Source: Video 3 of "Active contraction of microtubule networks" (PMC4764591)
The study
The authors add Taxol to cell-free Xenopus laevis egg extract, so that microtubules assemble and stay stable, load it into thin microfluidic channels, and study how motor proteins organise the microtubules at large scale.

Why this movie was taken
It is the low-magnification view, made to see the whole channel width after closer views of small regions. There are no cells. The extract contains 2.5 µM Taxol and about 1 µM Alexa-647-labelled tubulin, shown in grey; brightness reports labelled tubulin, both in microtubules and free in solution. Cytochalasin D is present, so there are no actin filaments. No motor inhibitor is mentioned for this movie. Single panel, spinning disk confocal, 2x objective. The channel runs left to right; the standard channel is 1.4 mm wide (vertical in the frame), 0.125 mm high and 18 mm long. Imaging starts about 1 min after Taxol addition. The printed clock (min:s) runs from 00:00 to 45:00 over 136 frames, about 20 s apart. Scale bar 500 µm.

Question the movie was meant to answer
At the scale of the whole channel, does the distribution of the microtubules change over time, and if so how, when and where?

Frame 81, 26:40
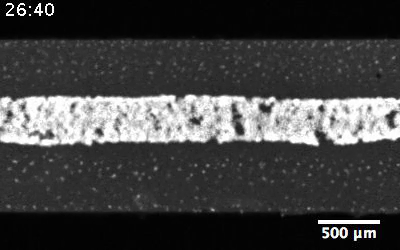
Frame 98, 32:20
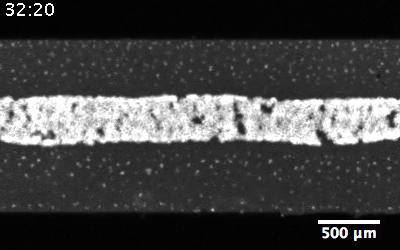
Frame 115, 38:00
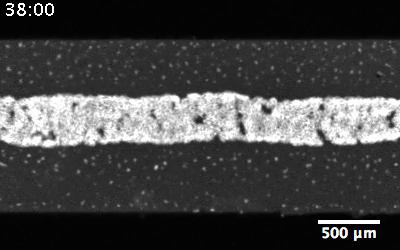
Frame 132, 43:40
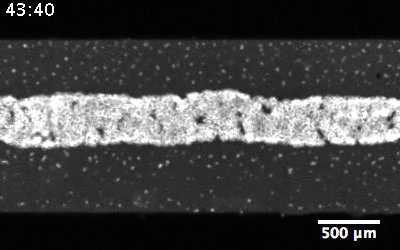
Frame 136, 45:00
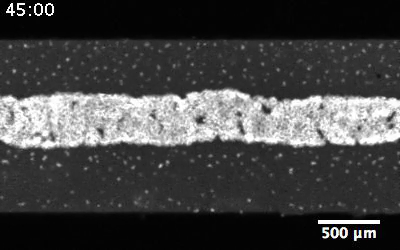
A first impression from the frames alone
The contracted gel reverses and slowly re-expands after its minimum. Seen in frames and measured in the notes: the gel narrows to about 359 µm near 29:20, then widens to about 392 µm by 45:00. Both margins move outward, the interior dims slightly and the gaps narrow. A simple relaxation to a fixed final density would level off and would not reverse. Inference: motor pulling weakens and lets crowded, bent filaments rebound, or polymer keeps growing inside the gel, or the gel swells osmotically. A global loss of ATP fits less well because specks in the lanes still merge during the same period. If motors stay active, the preferred density itself may be drifting, for example through filament lengthening.

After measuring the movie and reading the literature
Contracted microtubule gel later widens as cracks narrow
In one recording, a motor-driven microtubule gel that had shrunk to about a quarter of its starting width widened again by about 9% over the next 16 minutes while the cracks in it narrowed; other samples did this weakly or not at all, and the cause is untested.

What cannot be tested comes first: there is no height information, no late perturbation of motors or ATP, and only 1 of 5 independent recordings shows the effect clearly.

In that recording the reversal is real. The gel is narrowest at 28:20-29:20 and then widens 8-11% by 45:00, at every threshold and in 10 of 10 segments along the channel. The unsaturated copy of the same experiment gives 359 to 391 µm. Walls are stable. The strip also bows, so in places one margin moves inward.

The interior changes too. Before the minimum, crack zones open and most blocks shorten; afterwards 2 of 3 crack zones close at every tracking window and 2 of 4 blocks lengthen by 4-6%. One block is flat and one still shortens by about 1%. Net shortening of the field is only 0.7%. The gel dims 8% and its pores fill, while summed signal changes 3%. Widening is uneven: the inner rows of three blocks expand across the channel by only 2-6%.

My preferred reading, at about 50%, is that net contraction gives way to in-plane expansion. Two alternatives matter. Flattening in height would give the same dimming and spreading. Active crosslinking could pull cracks shut and stretch the blocks beside them, as gaps close in kinesin networks; it would not explain widening everywhere, but it removes block lengthening as proof of swelling. Pushing from the ends and added polymer are too small.

The cause is untested. In the authors' theory, motor number sets speed but not final density, so fading motors alone would not reverse the gel. Either preferred density falls or a passive pressure outside the theory is released. Merging specks in the lanes do not settle whether motors work.

Evidence against generality is substantial. The 0.44 and 0.9 mm panels reach minima at similar times but rise by less than a pixel, with mixed axial strain. The 0.16 mm panel is confounded. The torn gel of Video 4 still shortens at 45 min. At least 2 of 6 published replicates keep contracting.

The paper plots a slight late decline in its Figure 2B inset but I found no discussion of it. A kinesin-4 gel whose surface area rises after contraction is the nearest two-stage case; its interior density stays nearly constant. What remains new is one recording in which late widening, dimming and crack closing occur together. It is real, modest, sample-dependent and unexplained.

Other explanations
1. Flattening or sagging in z, spreading in the plane at constant volume: 22%. FOR: same dimming, same summed signal, softer edges. AGAINST: nothing direct. Cannot be tested here.
2. Active crack closure: motors crosslink across cracks, pull them shut and stretch the neighbouring blocks. 10% as the main cause. FOR: net axial strain is near zero, so blocks must lengthen if cracks close; gap closing by crosslinking is published. AGAINST: does not explain widening in all ten segments, including x=20-85, where the gel shortens. It may well account for part of the block lengthening, so lengthening alone does not prove swelling or compression.
3. Material pushed in along the channel: 5% here. AGAINST: net axial shortening is only 0.7% against about 9% width. It may drive the late widening in Video 4 and in the 0.16 mm panel.
4. Added polymer mass: 6%. AGAINST: signal +3%, lane level unchanged.
5. Blooming, defocus or drift: 5%. AGAINST: unsaturated copy, all thresholds, stable walls, internal sign reversal.
6. Unknown: 2%.
ATP loss is part of cause (a) and is not excluded. Lane specks fall in number (192 to 159, 164 to 128) and brighten, which can be passive merging. Dynein-inhibited samples contract for up to 360 min and Video 4 for 45 min, so extract can stay active, but those are other samples.

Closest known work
NEAREST FOR THE WIDTH: PMC4764591 (opened, the source): plots width and fraction contracted to 45 min, including a small late decline; does not discuss it.
NEAREST FOR THE CRACKS: PMC12136475 (opened by keyword): gaps and V-shaped cracks in light-controlled kinesin networks close by active crosslinking. Same: gap closure in a contractile microtubule network. Different: network contracts overall and was built with the defects; here gaps opened first and close while the gel widens.
PMC9835929 (opened by keyword): kinesin-4 gel contracts, then its surface area rises by roughening with interior density nearly constant. Same: two-stage reversal of a size measure. Different: surface rearrangement, not widening with dimming.
PMC7082124 (opened by keyword): theory of bundles turning from contractile to extensile; possible mechanism only.
PMC4764552 (opened by keyword): Insight; repeats the constant final density and calls its mechanism open.
PMC6018151, PMC5615920 (abstract openings only): buckling of contracting actomyosin sheets; theory of contracting or expanding networks.
LEFT AS NEW: in one recording, simultaneous late widening, dimming, and crack opening turning to crack closing.

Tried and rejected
Edge blooming and saturation: rejected (four thresholds, unsaturated copy). Drift: rejected. Axial squeezing: about ten times too small here. Universality: rejected (Video 4; at least 2 of 6 replicate curves). My earlier claim that intact blocks in general lengthen: narrowed to 2 of 4 after an added test with four window sizes, an earlier control interval and the unsaturated copy. My earlier claim that block lengthening shows compression: withdrawn, because active crack closure would also stretch blocks. First tracking with wide windows mixed cracks with blocks. Transverse strains tracked in the 0.44 and 0.9 mm panels greatly exceed the width change and were discarded. The Video 4 kymograph used wrong rows.

